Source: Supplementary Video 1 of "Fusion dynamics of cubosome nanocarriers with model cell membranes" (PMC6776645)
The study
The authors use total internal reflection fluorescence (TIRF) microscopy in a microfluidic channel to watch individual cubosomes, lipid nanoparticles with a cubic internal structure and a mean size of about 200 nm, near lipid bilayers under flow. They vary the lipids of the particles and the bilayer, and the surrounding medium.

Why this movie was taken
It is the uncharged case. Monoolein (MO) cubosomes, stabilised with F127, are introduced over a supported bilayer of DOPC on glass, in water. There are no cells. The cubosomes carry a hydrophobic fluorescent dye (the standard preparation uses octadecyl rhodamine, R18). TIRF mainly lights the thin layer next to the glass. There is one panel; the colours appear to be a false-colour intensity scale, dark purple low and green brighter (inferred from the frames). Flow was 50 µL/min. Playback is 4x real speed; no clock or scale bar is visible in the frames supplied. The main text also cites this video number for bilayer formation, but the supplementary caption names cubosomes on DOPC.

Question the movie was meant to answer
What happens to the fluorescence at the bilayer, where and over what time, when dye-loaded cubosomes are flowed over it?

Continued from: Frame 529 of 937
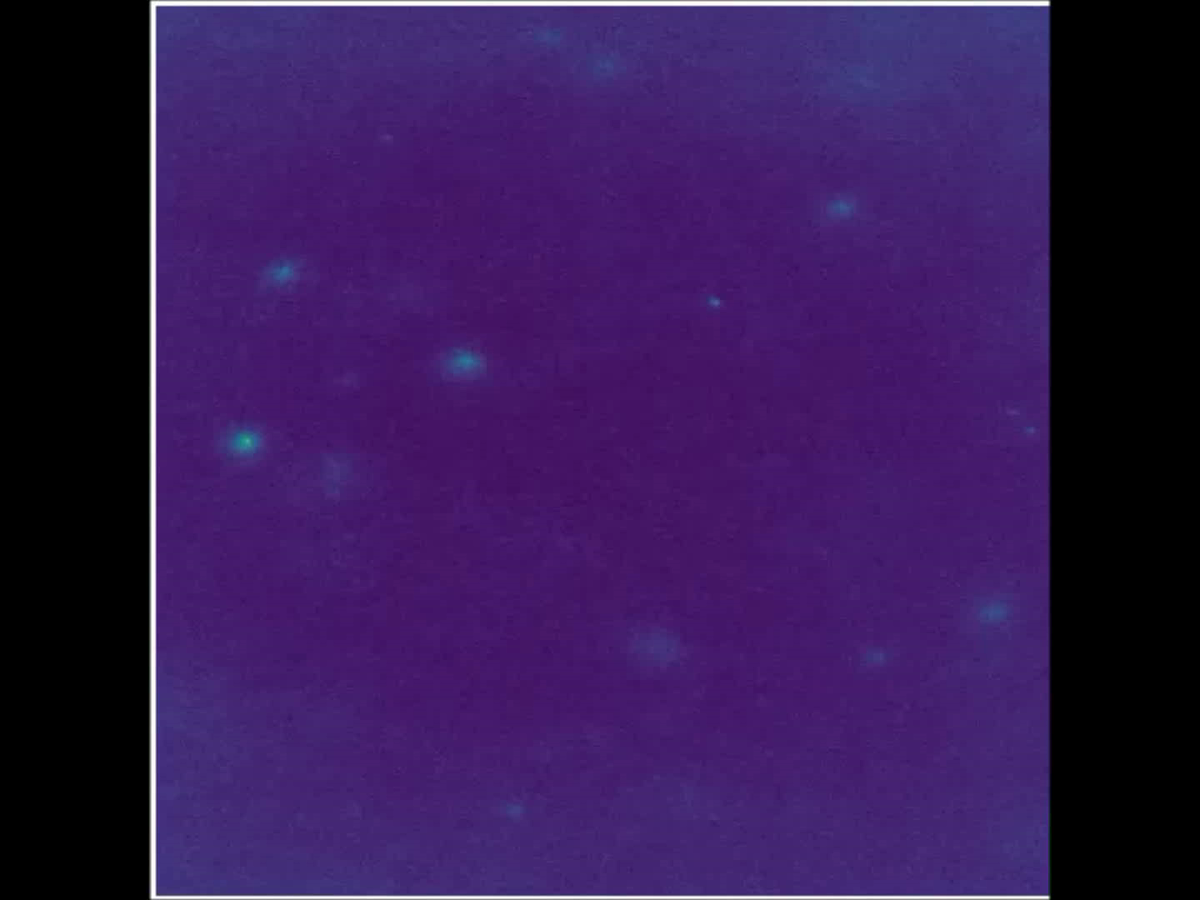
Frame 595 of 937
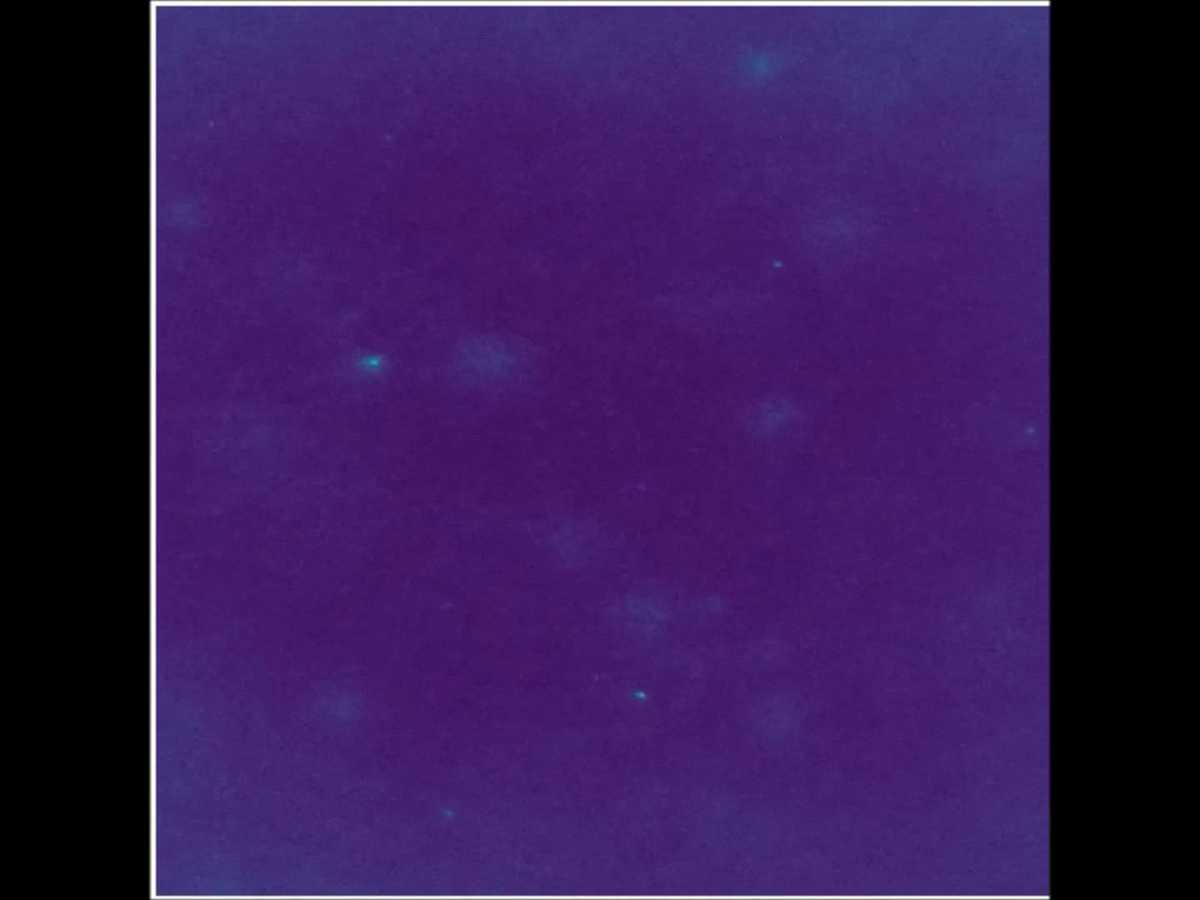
Cubosomes are still following two routes on the DOPC. The particle right of centre that was holding its place dims and then leaves: its site stays dark for several images while a compact spot appears a short way to the left. A dim spot then comes back near the old site and opens almost at once into a soft patch, which spreads almost to background. The same particle may have wandered and returned, or another may have landed, so this does not show a held particle releasing where it sat.

Other particles stay compact. A very bright arrival, upper right of centre, moves briefly, fixes in place and loses most of its signal without a halo. One left of centre shifts after arriving, then holds and fades, and one below centre wanders before becoming anchored. Bleaching, detachment or leakage too slow to form a visible patch would all fit.

Left of centre, a fresh release appears at the edge of an older, widening pool and merges with it, so dye-exposed bilayer still accepts particles. Farther left, the newest release still has a bright core and halo. Between the pools, a faint diffuse signal begins to rise over the middle of the bilayer, probably dye from overlapping old releases.

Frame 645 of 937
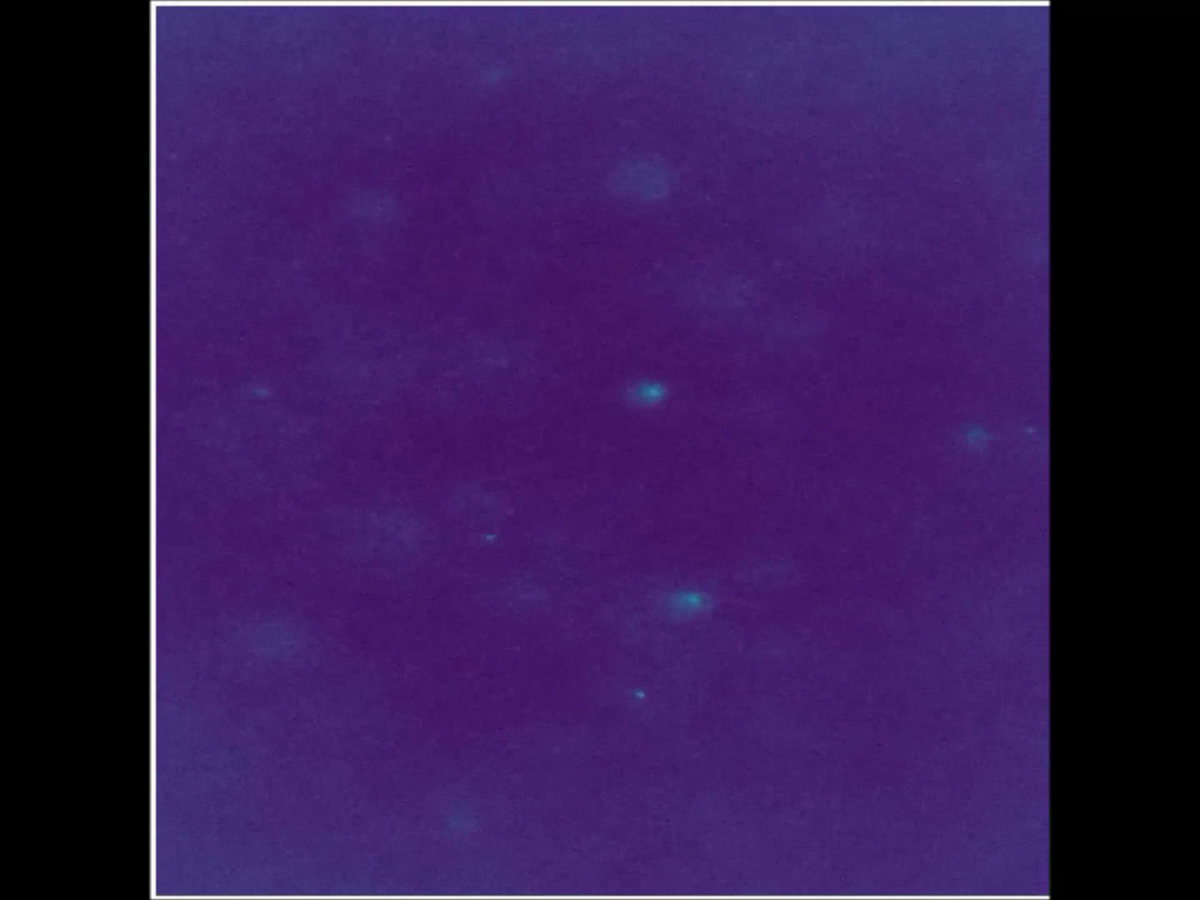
Cubosomes continue to unload dye into the DOPC, and some seem to empty almost completely. The clearest release, above centre, starts as an intense core, becomes a softer patch with no core by the next image, then widens around the same site into a broad, fairly even pool. A particle that kept much of its dye should have left a bright centre, so transfer was probably fast and lateral diffusion set the slower fading. Two releases at left follow the same course at different times.

Below centre, one particle stays compact and anchored throughout, dimming modestly, so arrested docking persists beside rapid transfer. The compact particle upper right of centre disappears without a patch of its own, while a separate release spreads nearby; detachment or bleaching would fit.

Two fresh releases, near and below centre, still have cores. The lower one follows a compact spot slightly to one side, which may be the same particle after shifting or another arrival. Older pools thin away as recognisable patches, but the bilayer between them now carries a weak diffuse glow over the middle of the field. Its dye has therefore probably merged and accumulated rather than vanished, although the glow is far dimmer than a fresh release.

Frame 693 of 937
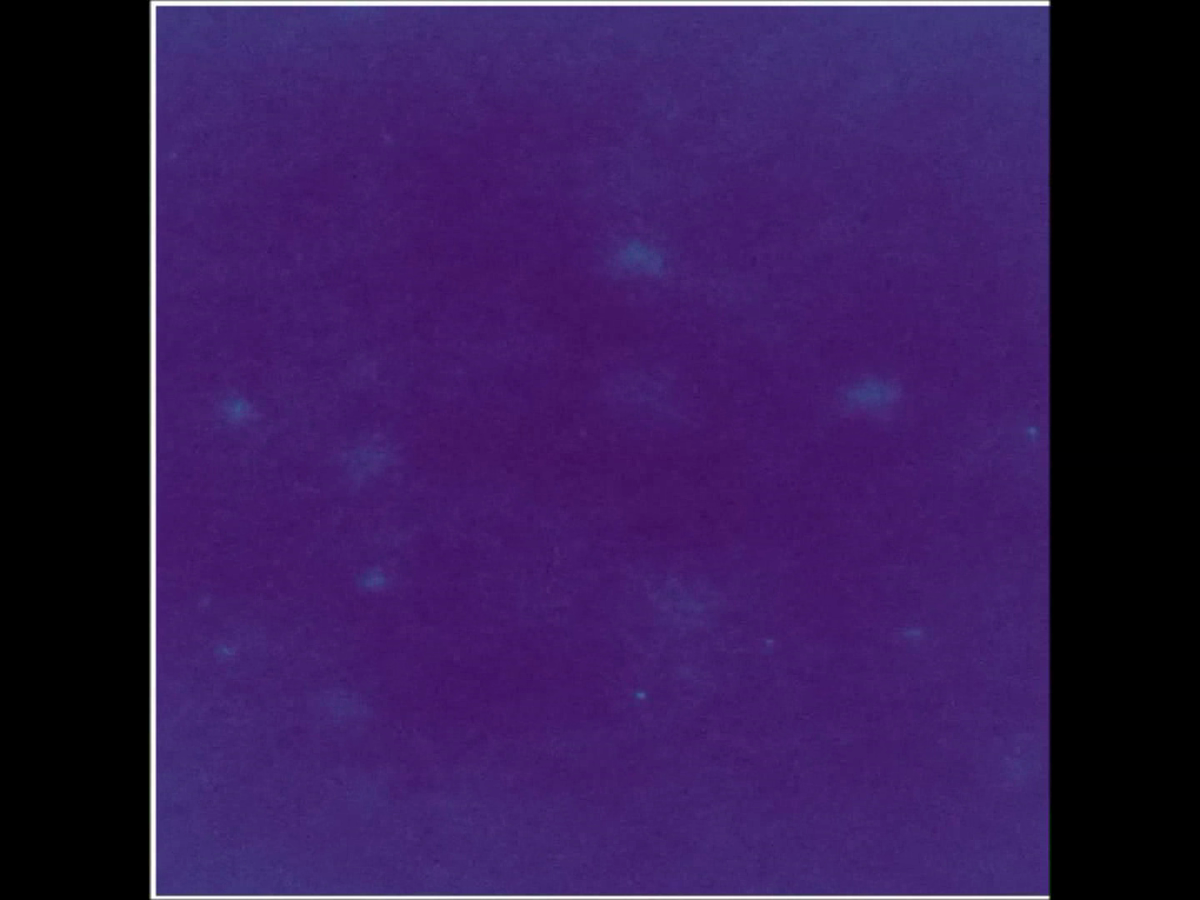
Cubosomes keep docking and then unloading into the DOPC, and three particles go through both steps here. Left of centre, one is first a compact spot, then a wider pool of similar peak brightness that spreads around the same site. Right of centre, a dim spot becomes a brighter, much wider patch. Total signal therefore rises as dye enters the bilayer, again fitting dequenching, although movement deeper into the evanescent field could add to it. A third, fainter particle at left follows the same course but soon vanishes into the background, probably because it carried less dye.

The two releases that still had cores lose them early, then thin slowly as dye diffuses. A bright release above centre does the same later.

The anchored particle below centre remains compact while these neighbours dock and empty, so waiting times differ widely under the same flow and lipid conditions. Another, near the left edge, dims without a clear pool; bleaching, slow leakage or detachment would fit.

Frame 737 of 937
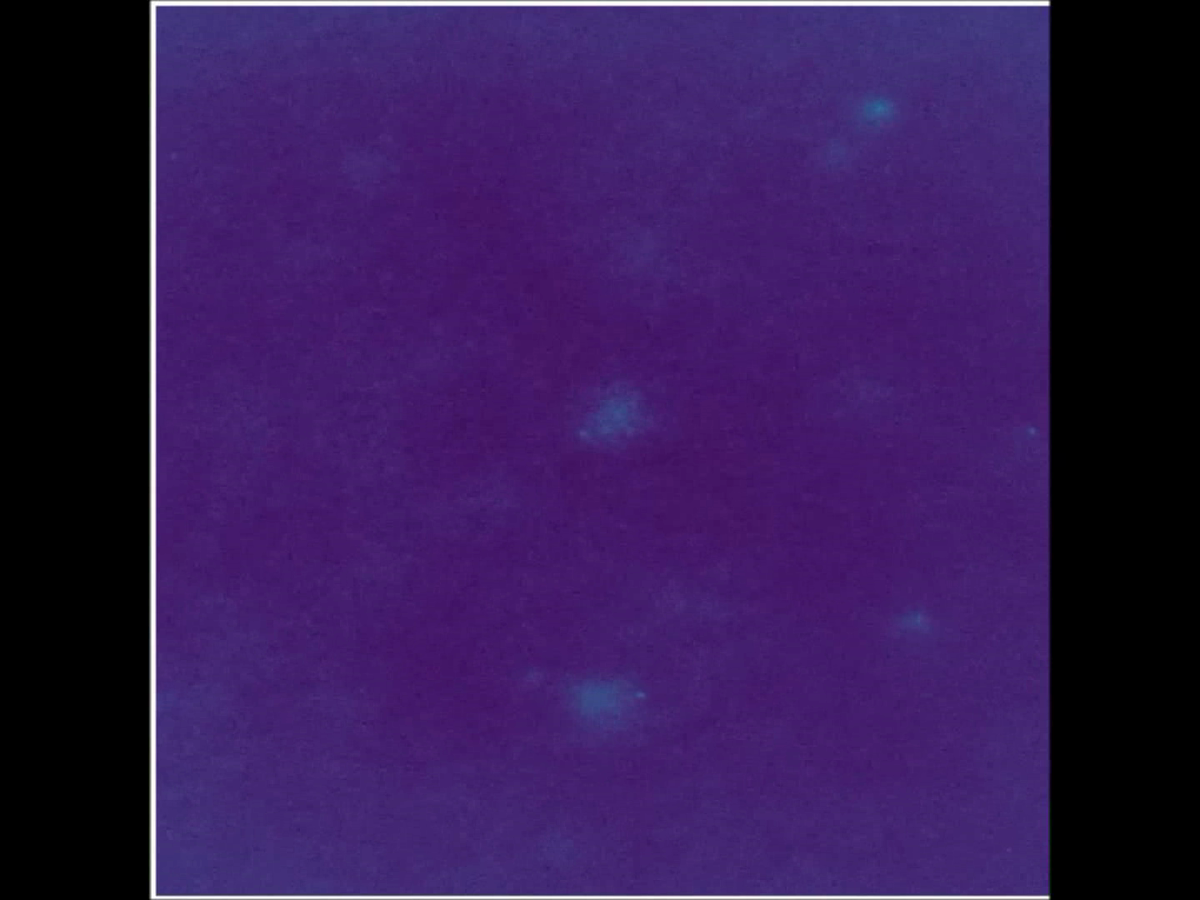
A bright cubosome creeps along the DOPC before emptying into it. Below centre, it arrives as an intense compact spot and shifts in short steps toward the anchored particle, and it can be followed image by image, compact throughout, until a wide core with a halo opens beside its last position. Total signal then rises about tenfold, the core disappears and the pool widens around a fixed site with little loss of total signal. Probably weak, F127-cushioned contacts let it slide or roll until bare lipids meet and fusion pins it. In a different system, vesicles carrying only a fusion protein also wander on a bilayer until they stop and fuse at once [PMC6349546].

The anchored particle stays compact even as this pool spreads up to it, so dye-exposed bilayer alone does not trigger release.

At centre, a compact spot lands and dims in place, a second spot appears right beside it, and a release opens there at once. Either the newcomer burst, or the first particle did after a small move. A dim spot seen later at the far edge of this pool is a separate particle, standing where a faint speck had been before the release. The pool also loses its core and widens. Smaller releases at upper left fade quickly, consistent with less dye, while new ones begin at upper right and lower right.

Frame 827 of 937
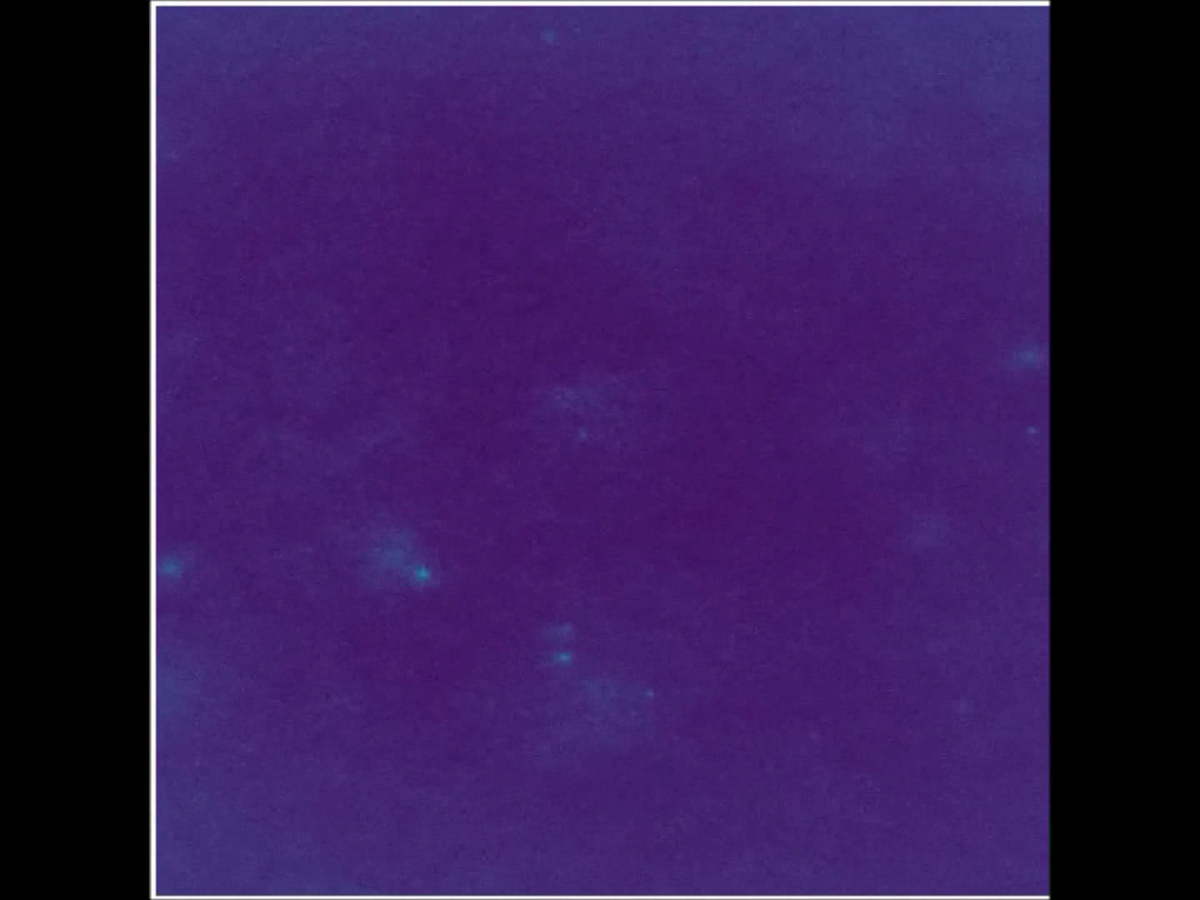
Cubosomes are still arriving and emptying into the DOPC, and even repeatedly dosed bilayer takes more. Below centre, a compact particle lands inside the old, widening pool and is then replaced by a soft patch at the same site, so earlier transfer leaves the bilayer able to accept dye. Left of centre, a bright release loses its core and spreads around a fixed centre, while another bright particle appears at its edge.

Several compact arrivals, mostly toward the upper left, vanish without a patch, probably detaching or passing through the lit layer.

The dim particle at centre, on the rim of the old pool, outlasts that pool and a second burst nearby, so neither the burst nor the dye around it makes this particle release. The particle I called anchored below centre makes one small step early on, then holds, so its attachment is not strictly rigid; F127-cushioned contact could allow this. Individual pools still thin away, but the weak diffuse glow over the middle of the bilayer persists between them. It no longer climbs clearly, perhaps because dye now spreads out of view or bleaches about as fast as it arrives.

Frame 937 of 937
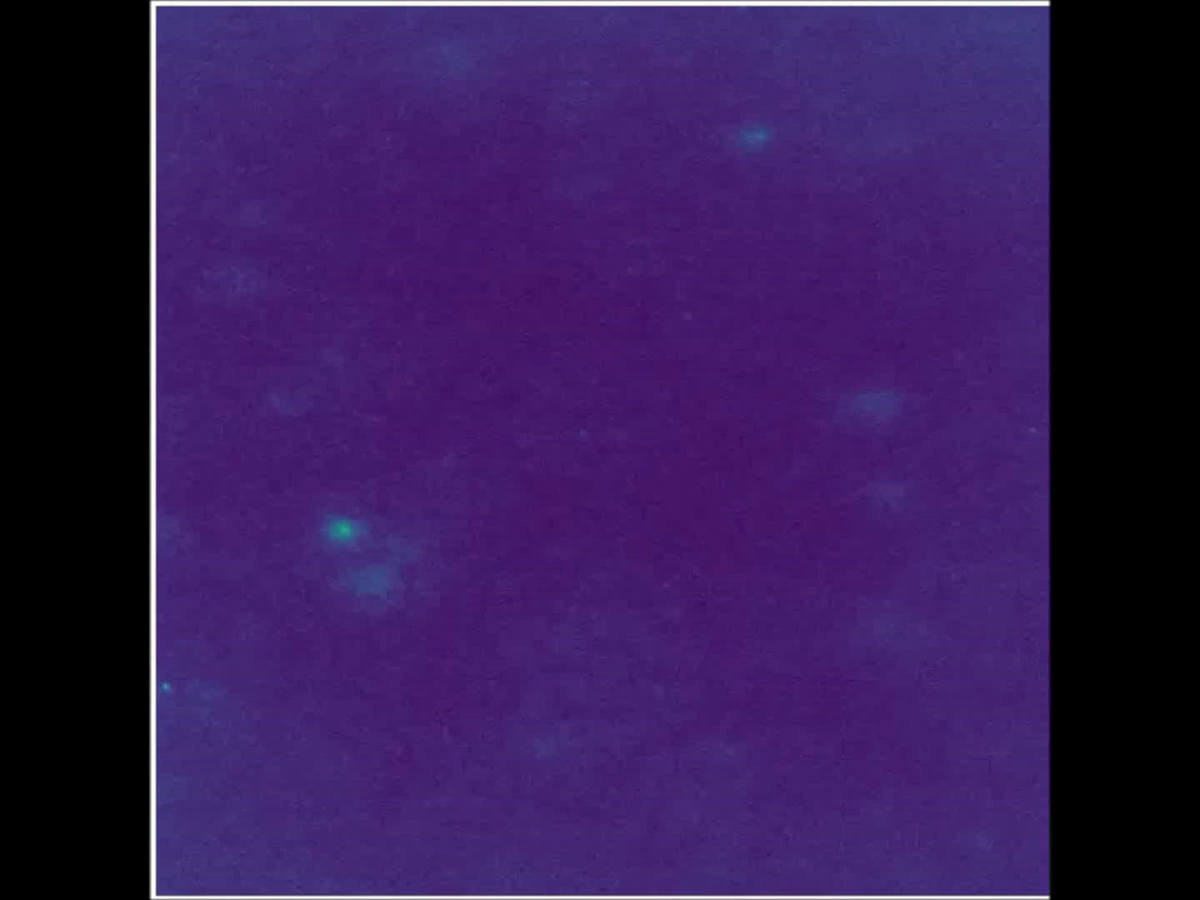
Cubosomes are still docking on the DOPC and emptying into it at the end of the movie, so the bilayer has not visibly lost its capacity to accept dye. Left of centre, the pool and the particle at its edge merge into one patch that thins almost to background. The same area then takes a bright new release, which loses its core and spreads around its own site while another intense release begins beside it. Right of centre, low down, one particle is compact and shifts about for a few images, then gives several times more signal as a soft patch that becomes a broad, faint pool.

The other outcome persists. A bright arrival at the left edge dims in place without a halo, and the anchored particle below centre dims to a trace without leaving a patch, so bleaching or slow leakage is more likely than a burst. At centre, a new compact particle settles almost on top of the dim one and fades, so the spot left there may be either.

Dye delivery is therefore local and abrupt, followed by slower lateral dilution. The old pools have not disappeared entirely: a weak diffuse glow covers most of the middle of the bilayer. Fusion probably explains the bursts, but dye alone cannot show where the monoolein goes.

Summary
Flow carries uncharged monoolein cubosomes to a fluid DOPC bilayer, where many dock and pass hydrophobic dye into it. The notes can be timed only by frame number, because the movie runs at 4x and shows no clock. The bilayer was essentially undyed at frames 1–13. The first anchored particle landed near frame 41 and the first abrupt release came near frame 115; releases then became more frequent, from a few to roughly 40 per 100 frames by about frame 500, with several pools of different ages coexisting by frame 529. A typical release appeared between one image and the next as a bright core with a halo, often after a compact spot nearby, then widened and faded around a fixed site. Its total signal stayed nearly constant while it spread. Fusion probably drives the burst, and lateral diffusion sets the slower dilution. Other particles stayed compact, then dimmed or disappeared without a visible pool. From about frame 530 to 740 a weak diffuse glow built up over the middle of the bilayer. Releases continued at frame 937, some on bilayer that had already received dye. No net charge attraction is expected, so hydration, van der Waals or hydrophobic forces probably allow contact, with F127 perhaps delaying it.

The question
Dye enters the DOPC at scattered sites where single cubosomes land, then spreads sideways. Frames 1–13 give the undyed state, frames 115–249 the first pools, and frames 319–367, 425–451 and 697–743 compact spots becoming wide patches. Each burst takes no more than a few frames. The pools then widen with their squared width growing in proportion to time, at a similar rate at separate sites, as free diffusion in one continuous fluid sheet predicts. In clear cases the total signal changes by only about a tenth over 30–40 frames, so dilution rather than bleaching explains most of the early fading. Absolute times and diffusion rates cannot be given without a clock and scale. Old pools merge into a glow that is weak but real: it rises in the middle while the edges of the field dim slightly. In the companion movie of charged cubosomes on a charged bilayer, the whole bilayer brightens far more, although the two display scales may differ.

The mechanism is answered only partly. Dye transfer does not prove that monoolein mixes with DOPC, and bleaching over longer times is unknown.

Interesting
1. Particles that stay compact at one spot for long seldom end in a visible burst there. Those near the first anchoring site (frames 41–249), upper right of centre (571–621) and below centre (569–937) all dimmed without one, and a particle right of centre left its site before a release opened there (541–555). Uneven F127 coverage or a defect in the bilayer could arrest them. The pattern is fairly clear, its cause a guess. Fates could be counted across F127 doses, with bleaching controls.

2. Particles that burst often wander first, after which the pool's centre stays fixed (frames 319–327, 697–711 and 899–907). Others burst with no earlier spot visible. Weak contact may allow sliding until fusion pins the particle; vesicles carrying only a fusion protein behave similarly on another bilayer [PMC6349546]. Confidence is moderate, because only some were followed image by image. Faster imaging of sparse particles at several flow rates would test it.

3. Total signal rises about threefold to fifteenfold at release (for example frames 295, 327, 427, 679 and 711), assuming the display scale is roughly linear. Relief of self-quenching, known for R18 [PMC10220649], would fit; a stronger evanescent field at the bilayer and dye orientation also raise signal on fusion in other systems [PMC8631473]. Confidence in the rise is high, in its cause moderate. Varying dye load or measuring fluorescence lifetime would separate them, and a labelled monoolein analogue would help show whether particle lipid follows the dye.

